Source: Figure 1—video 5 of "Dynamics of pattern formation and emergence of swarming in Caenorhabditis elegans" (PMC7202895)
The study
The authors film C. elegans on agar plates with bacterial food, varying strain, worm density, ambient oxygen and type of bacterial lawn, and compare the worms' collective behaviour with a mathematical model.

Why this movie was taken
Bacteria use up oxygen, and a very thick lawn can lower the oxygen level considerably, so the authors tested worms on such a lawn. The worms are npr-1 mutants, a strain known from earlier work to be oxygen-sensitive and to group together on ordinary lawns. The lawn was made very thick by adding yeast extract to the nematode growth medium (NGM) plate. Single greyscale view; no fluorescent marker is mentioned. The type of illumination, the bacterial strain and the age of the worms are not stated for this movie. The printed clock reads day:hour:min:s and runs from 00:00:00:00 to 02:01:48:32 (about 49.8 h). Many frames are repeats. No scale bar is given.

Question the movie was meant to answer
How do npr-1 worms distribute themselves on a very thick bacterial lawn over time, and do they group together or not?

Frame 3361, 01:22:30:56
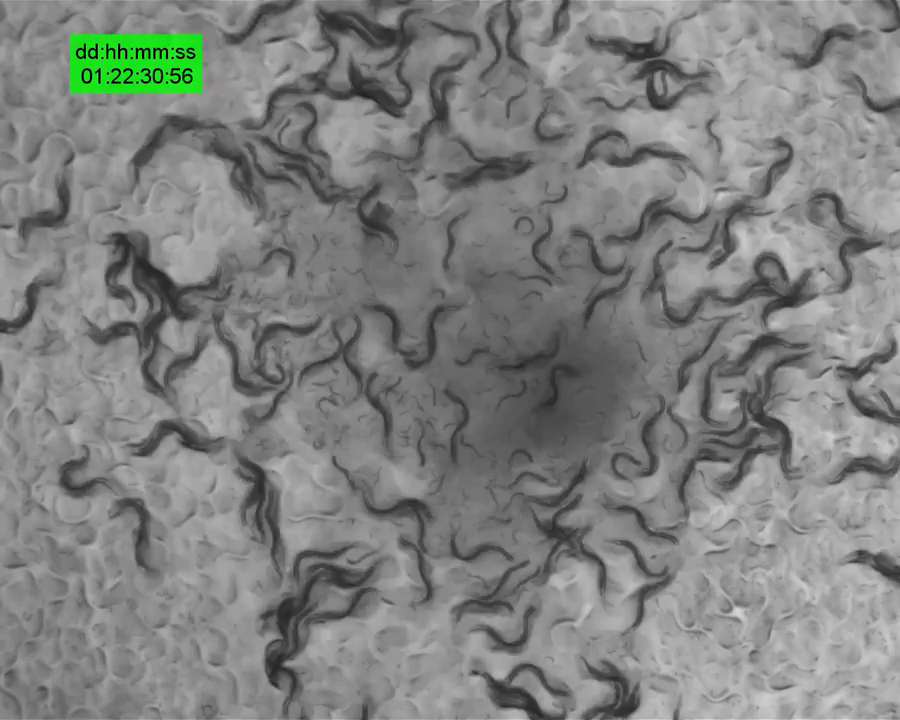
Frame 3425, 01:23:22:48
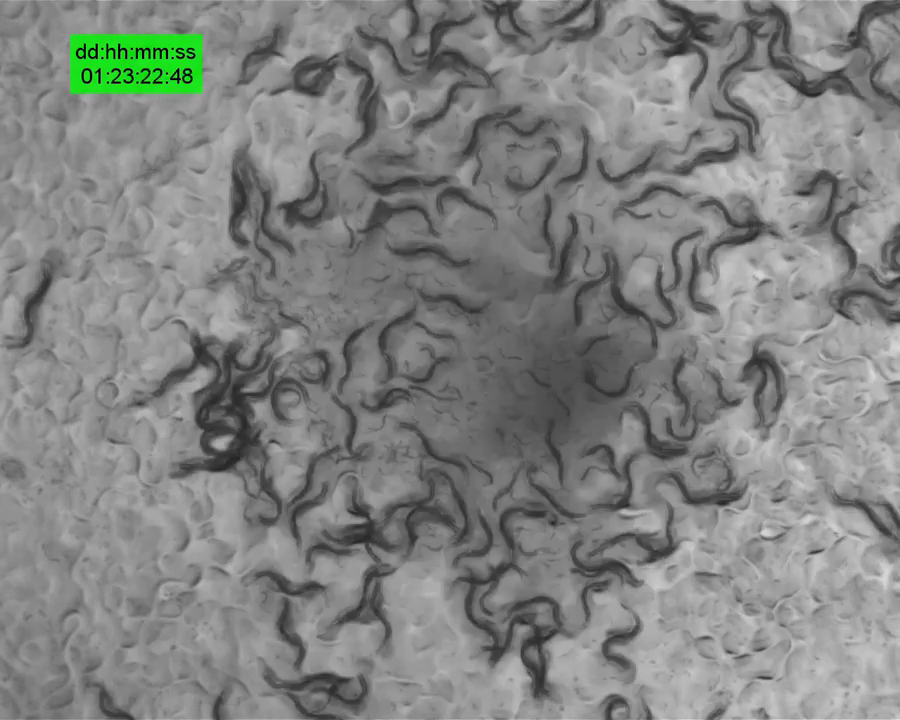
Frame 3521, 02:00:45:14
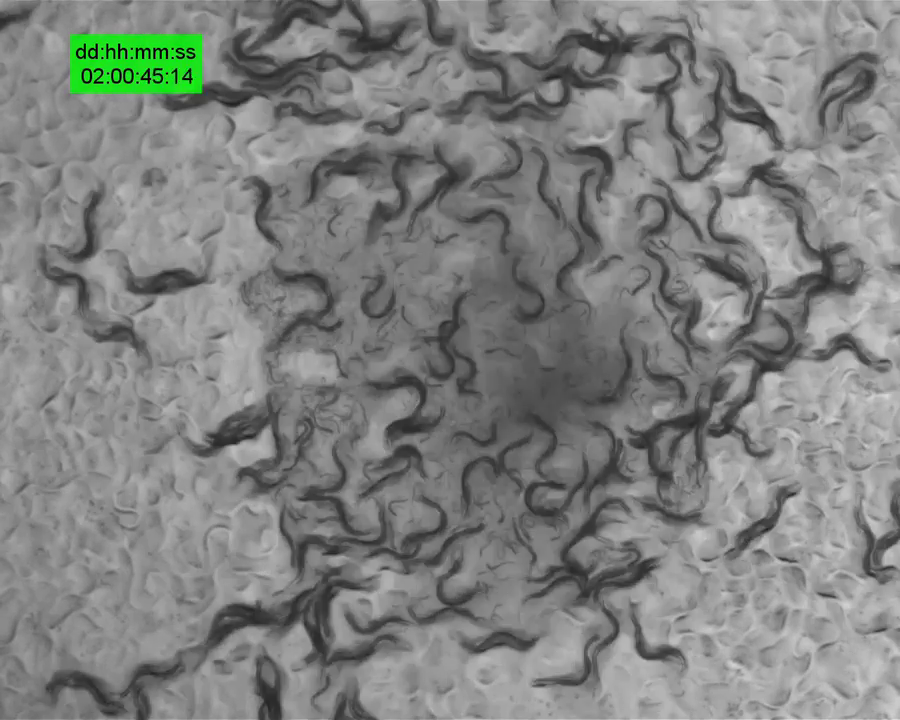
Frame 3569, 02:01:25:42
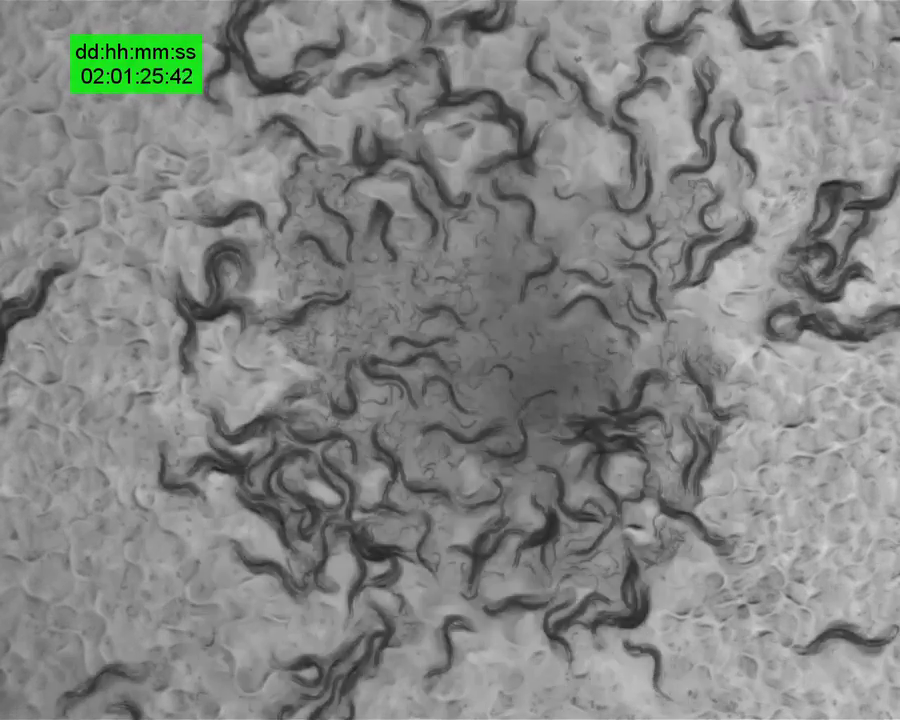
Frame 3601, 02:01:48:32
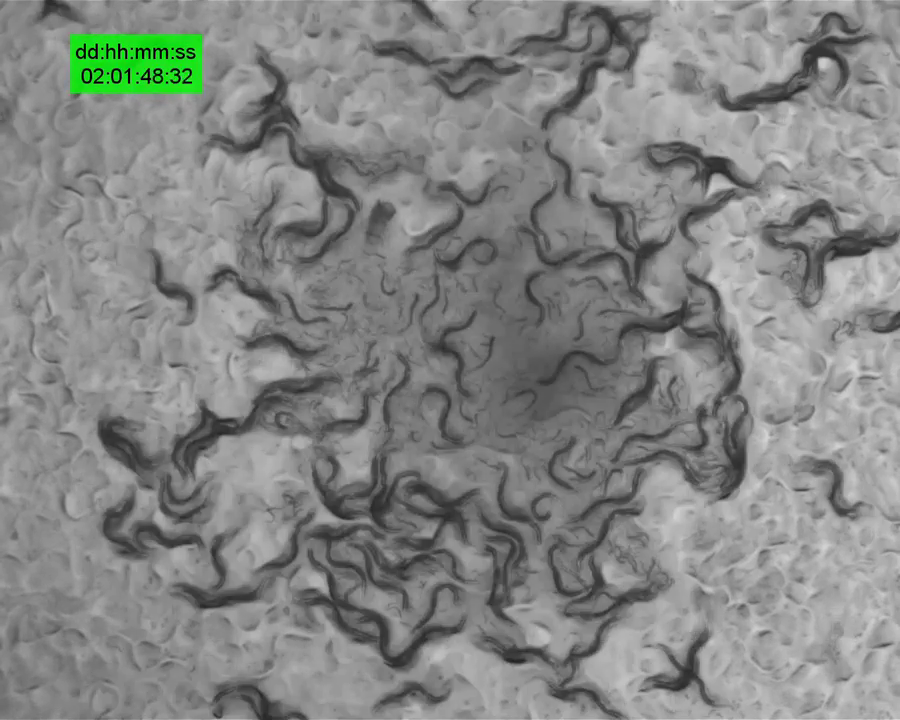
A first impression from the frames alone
Mixed-age clumps: tufts of fine, hair-like animals inside loops of large worms. Frames: by 01:23:22:48 a curl of fine threads lies among large worms at the rim. Similar tufts lie inside or against bundles at 02:00:27:36, 02:00:45:14, 02:01:25:42 and 02:01:48:32. In the last frame a sac-like bundle of parallel large worms encloses many fine threads. They look concentrated at the thinned edge and are sparser in the core. Inference: very young larvae may be trapped with, carried by or attracted into adult clumps, or may gather on the same scraps of bacteria. They could also be newly hatched broods, from eggs laid in the clump or from larvae hatching inside a mother. The clumps may therefore hold more than one generation and may carry food and offspring off the patch.

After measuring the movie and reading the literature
Small larvae and big worms share lawn's edge
As a thick bacterial lawn is eaten away, tangles of tiny worms lie beside and between large worms at its thinning rim; in this one movie both gather at the same edge, and whether the large worms ever hold or carry the small ones was not shown.

What cannot be settled comes first. The movie cannot show whether large worms carry or trap small ones, how old the small ones are, or whether they hatched on the spot. Frames are about 5-6 min apart, bundles are opaque, and there is one plate.

The first reader did see something real. Tangles of fine curved threads, best read as very small worms, lie beside and between large worms at the rim of the shrinking lawn in all six late frames inspected. They change shape as animals would. They appear by about 44 h, and a similar tangle of small worms with two very large ones occurs within the first hour.

The claim I keep is the shared edge. Threads are denser near the lawn's edge than in its core in 26 of 26 late frames, and so is the area covered by large worms. Scaling the threshold to local brightness keeps the result, and planted threads are recovered equally well in the dark core, so poor contrast there is not the cause. Wrinkles also trigger the detector, so these are relative densities, not larval counts.

A special bond with large worms is not shown. Threads were no more common near the true positions of large worms than near positions from other times: 1.15 against 1.30, with the true positions ahead in 1 of 26 frames. The detector reads low near worms, and planted threads moved the ratio only from 1.14 to 1.29, so a modest attraction could be missed. The test for enclosure inside loops failed its control and says nothing.

Three sequences judged by eye suggest that tufts stay while large worms come and go: the early tangle preceded and outlasted its large visitors, a later tuft kept its patch for about half an hour, and the threads of the final sac already lay in about that pocket one kept frame earlier. Against this, the early tangle was distorted between large worms at frame 64, so some passive pushing is likely.

The paper says only that these worms form no clusters and avoid the thickest lawn. Its Figure 2-figure supplement 3a pictures small worms clumped round a large one, uncommented; Figure 1-figure supplement 2 adds nothing. The nearest other papers I opened concern larvae driving adults off food and aggregation of young adults alone.

Best reading, about 70%: small and large worms share the same food margin. Whether food, oxygen or moisture draws them is untested. It extends known npr-1 edge-dwelling modestly.

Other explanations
1. Adult bundles trap or drag larvae and wet bacteria, about 15%. For: sac in 1 frame (3599), distorted tangle at frame 64, tuft at a worm on grazed ground. Against: 0 tufts could be followed moving with the same worms; in 3 sequences the tuft roughly stayed put. The decisive test, short-interval filming, is not available.
2. Attraction of larvae to adults or the reverse, about 5%. Against: true mask beat the time-shifted masks in 1 of 26 frames. The test is weak and biased low, so it does not exclude a modest attraction.
3. Fresh broods hatched in the clump or inside a mother, about 8% as the cause of tufts. For: thin threads are common late, when large worms abound. Against: no mother with larvae inside is resolvable; untested.
4. Wrinkles or slime trails, about 2%. Against: tuft shape and changes between frames. For caution: the detector does fire on wrinkles.

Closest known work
Nearest opened: PMC7202895, the source: same movie, avoidance of the thick core, and an uncommented picture of a mixed-size clump on a thin lawn. Left as new: only the description of small-worm tufts among large worms at the rim of a shrinking thick lawn, on 1 plate.
PMC5579267 (opened): larvae on a food patch raise adult leaving through a pheromone and nematocin; NPR-1 appears not to be involved. Same: larvae and adults on one lawn. Different: leaving, not clumping.
PMC6522220 (opened): npr-1 aggregation and swarming with synchronized young adults, larvae filtered out. Different: single stage.
PMC4445038 and PMC8354456 (abstracts only): starved L1 larvae aggregate. Different: no adults.
PMC3229504 (abstract only): starved mothers die by internal hatching.
PMC3937155 (abstract only): npr-1 variation decides spreading through the lawn or aggregating at its edges.

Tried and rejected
A first proximity run printed nothing and was rewritten. Raw ratios near worms were not taken as avoidance, because wrinkles gave the same bias; a second segmentation with planted threads followed. The enclosure test (0.77 true against 1.32 shifted, 0 of 26) was discarded because it failed its planted control. Map persistence (threads r 0.58 at lag 1, 0.47 at lag 12; large worms 0.28 and 0.18) was not used as evidence that tufts stay put, since the plateau reflects the static edge gradient and surface texture. An earlier worry that the dark core lowers detection was tested and not borne out. Other movies could not resolve larvae inside aggregates.

